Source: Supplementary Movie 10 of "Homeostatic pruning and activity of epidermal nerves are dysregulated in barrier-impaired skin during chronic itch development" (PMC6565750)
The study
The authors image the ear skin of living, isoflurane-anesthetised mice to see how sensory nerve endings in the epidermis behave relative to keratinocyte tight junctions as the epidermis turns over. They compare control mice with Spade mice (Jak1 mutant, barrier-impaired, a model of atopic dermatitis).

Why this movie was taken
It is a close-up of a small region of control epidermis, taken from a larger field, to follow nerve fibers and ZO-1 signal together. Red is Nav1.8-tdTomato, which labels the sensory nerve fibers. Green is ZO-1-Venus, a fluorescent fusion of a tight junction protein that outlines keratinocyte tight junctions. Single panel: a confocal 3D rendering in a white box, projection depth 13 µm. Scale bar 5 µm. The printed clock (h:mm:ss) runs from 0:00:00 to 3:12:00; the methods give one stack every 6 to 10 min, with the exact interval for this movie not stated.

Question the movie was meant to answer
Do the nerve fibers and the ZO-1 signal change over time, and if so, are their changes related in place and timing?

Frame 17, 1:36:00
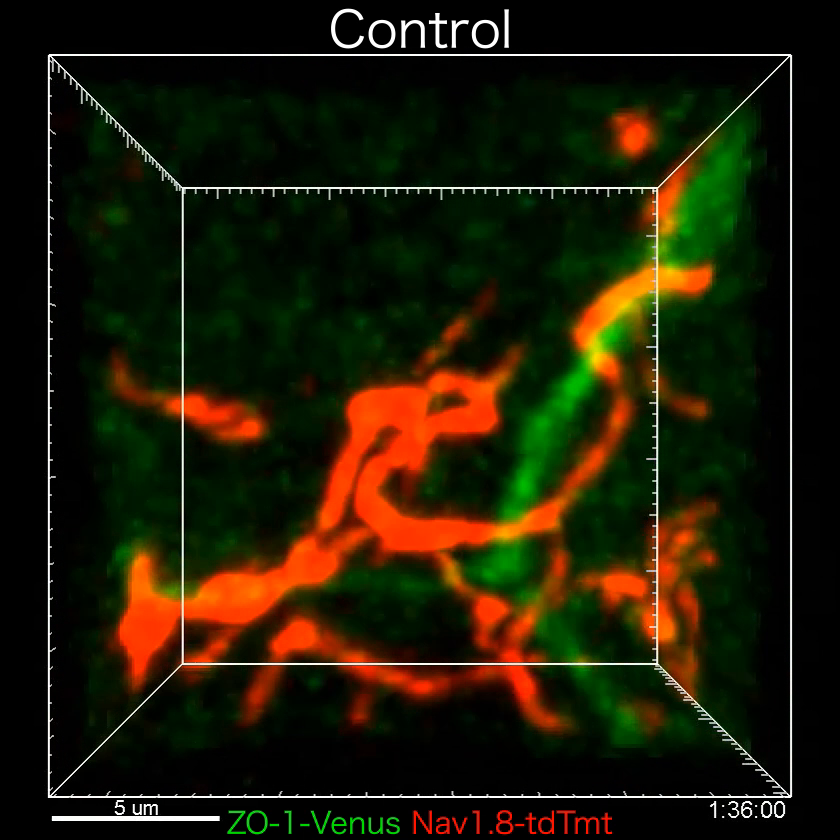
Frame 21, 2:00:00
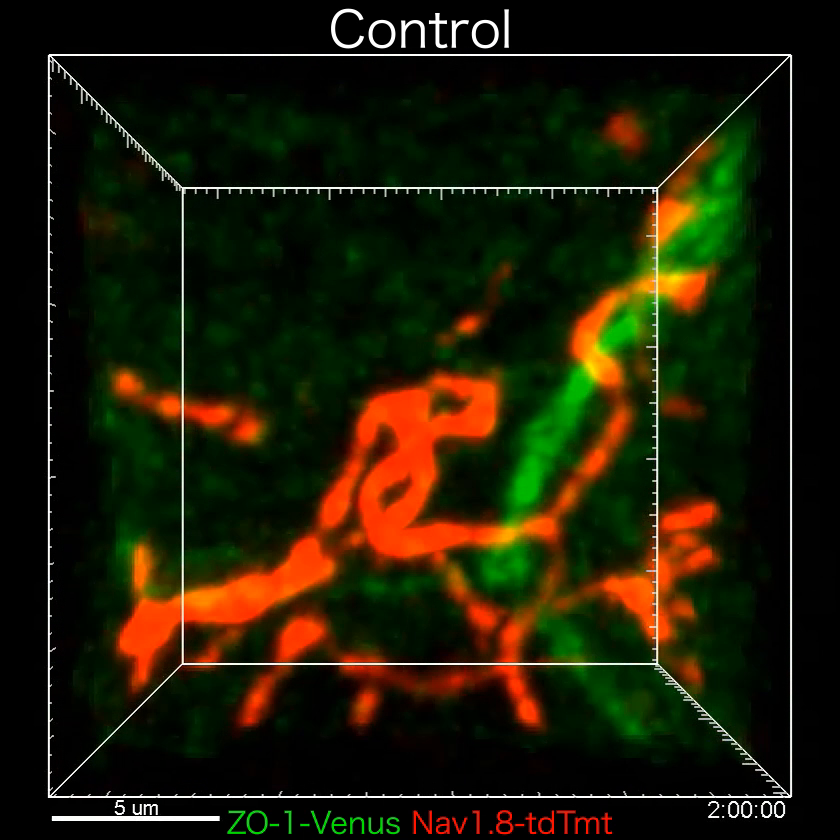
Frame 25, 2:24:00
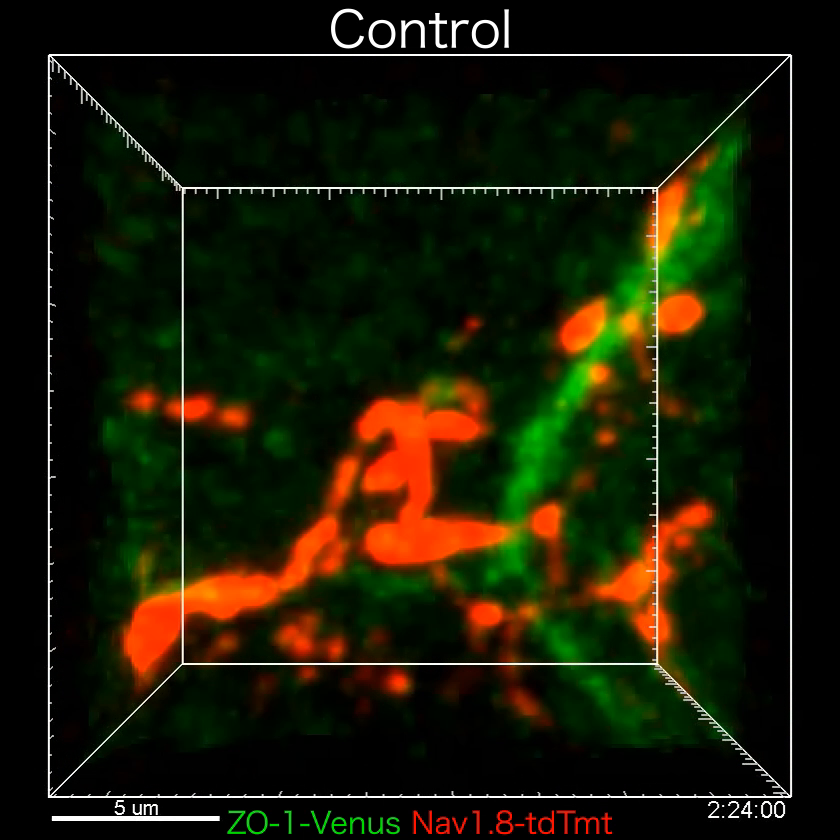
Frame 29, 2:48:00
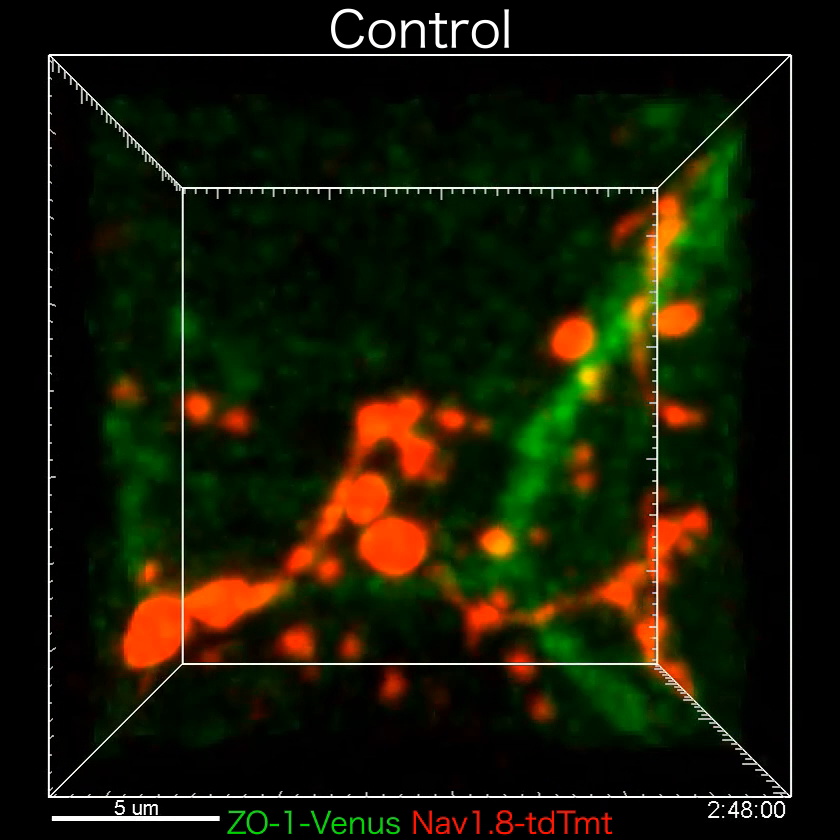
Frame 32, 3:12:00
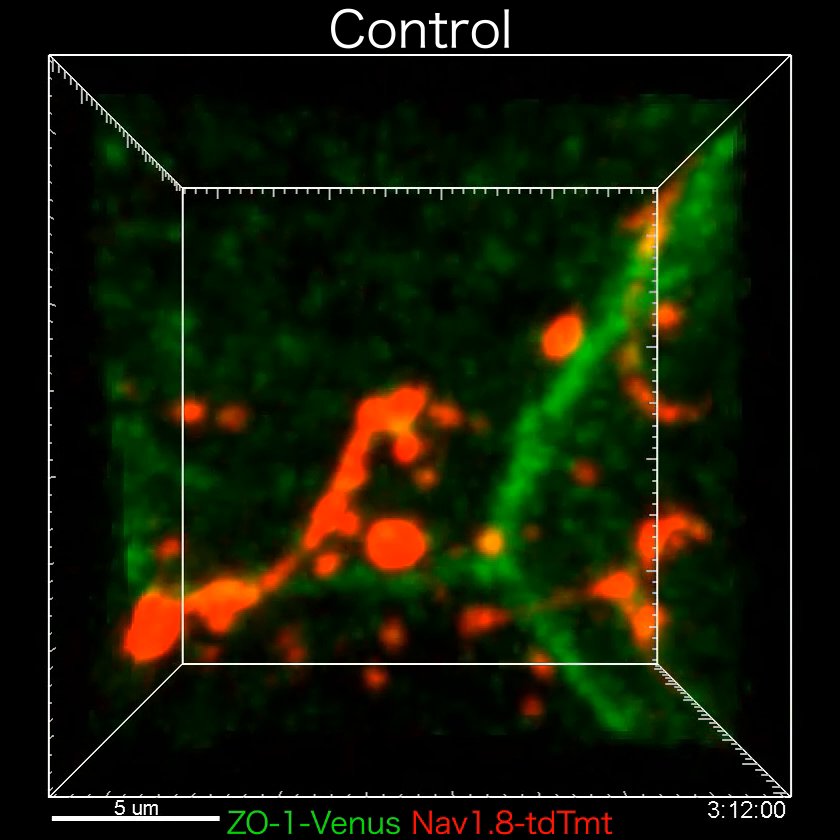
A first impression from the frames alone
A transient ZO-1 punctum forms where the loop is cut and is nearly gone about 12 minutes after it appears. Seen: at 2:24 a diffuse ZO-1 patch lies over the fading outer curve. At 2:30 it is a compact spot in the gap between the crown and a detached bead, and by 2:36 it is almost gone while the gap stays open. No ZO-1 line runs there before or after, so a junction drifting into depth is a poor explanation. Inference: a keratinocyte may briefly build a junction-like contact around or behind the failing fiber, or the fiber's collapse may free ZO-1 to cluster. The fiber is already fading when the patch appears, so the order of cut and ZO-1 is unresolved at six-minute sampling. The study was designed to look for such a link; what is unexplained is how short-lived the spot is and how it can form off-border.

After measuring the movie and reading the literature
Brief ZO-1 spot where a nerve breaks
In one control movie, a tiny spot of a tight-junction protein lights up for one or two six-minute frames where one skin nerve loop breaks; it is real, and it is exactly what the authors published this movie to show.

What cannot be tested comes first. The movie is a rendered projection with one stack per 6 min, so whether the ZO-1 spot and the nerve share a depth, whether the spot lies in a keratinocyte, and which came first are open. The whole case is one event in one control movie.

That event is real. After removing the green carried by the tdTomato display colour, Venus at the outer arc of the loop reads 50, 87, 151, 59 and 30 in frames 24-28, while red there falls from 162 to 55 over frames 24-26. It is about 0.8 µm across and nearly as bright as the border. It ranks first of 165 off-border Venus peaks in this movie and exceeds all 2,604 sampled low-red sites, which overlap. Bleed-through fails because Venus peaks as red falls.

Several measurements limit what it means. Of 8 off-border places where fiber was lost by frame 26, only this 1 shows a strong Venus gain. A sudden speck occurs in frame 5 with no fiber. In Movie 5, the wider view, bright puncta sit in a neighbouring cell at no evident break, and our spot is not distinct; a Movie 6 search was too unspecific to give a rate. In Movie 11 (Spade, one event) Venus at a nerve bend reaches 164 at 190 min against about 105 either side, yet the nerve persists. A build-up is thus not sufficient for cutting in that one mutant event.

The finding is the one this movie was published to show. Its legend is 'Nerve fiber pruning at a transient, punctate ZO-1 accumulation'. Supplementary Fig. 4c puts arrowheads on the same spot at 144 and 150 min, and shows none at 138 or 192 min. Results and Discussion describe its off-border position and transience, suggest an active keratinocyte response, and leave the mechanism open. The nearest other paper opened, PMC6450671, describes epidermal sheaths with junction proteins on fly and fish neurites, not a brief ZO-1 spot at pruning.

Consequence or accompaniment seems likelier than cause: red is already down when Venus peaks, and Movie 6 fragments rise by frames 24-25. But Venus is slightly up at frame 24, the Movie 5 tiles rise gradually, and the Movie 6 crop may contain part of the same pruned branch. Observation confirmed for one event; the keratinocyte-contact inference is plausible, untested and the authors' own; novelty is essentially nil.

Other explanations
Origin of the signal (alternatives to a real accumulation at the break): bleed-through or debris, about 3%: Venus peaks as red falls, separate emission filters. Chance overlap in place and time or a different depth, about 10% together, counted within the claim that it is linked to this break: the spot is the Movie 10 outlier, but bright specks elsewhere in the field and the flat projection keep this open. Junction drifting in depth, about 2%: no line there before or after.
Role, if real: consequence or accompaniment of collapse, about 55%. For: red already down by frame 25, Venus peak at frame 26; Movie 6 fragments rise by frames 24-25. Against: Venus is already slightly up at frame 24 (disc 11), so order is unresolved. Cutting, about 15%. Undecided, about 30%.

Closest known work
PMC6565750 (opened): the same movie, spot, times and reading, including off-border position and transience. Left as new: only the numbers given here (trace, rank among peaks, 1 of 8 sites), not a finding.
PMC6450671 (opened, passages): in fly and zebrafish, epidermal cells wrap sensory neurites and recruit junction proteins, in zebrafish partly as spot junctions; PIP2 domains disappear soon after axotomy. Same: epidermal junction proteins at neurites. Differs: no ZO-1 in the passages read, sheaths mostly long-lived, no transient spot at pruning in mouse.
PMC11324514 (abstract only, not opened): ZO-1 condensates in junction belts; no nerves.

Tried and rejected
Bleed-through (rejected by unmixing). Chance specks (unlikely within Movie 10, not excluded field-wide). Tip of the lower bead in frame 26: 111, within the 96-160 of other frames, not claimed. Fragment counts in Movie 10 are too noisy to date the break; Movie 6 jumps 72, 96, 120 in frames 23-25. Movie 5 tile map: affected tiles rise over about frames 23-28, not in one step, which weakens the synchrony idea. Movie 6 transient-peak detector: 735 peaks, unspecific. Movie 5 as positive control: the spot was not distinct there by eye. Movie 11 shows each stack twice.

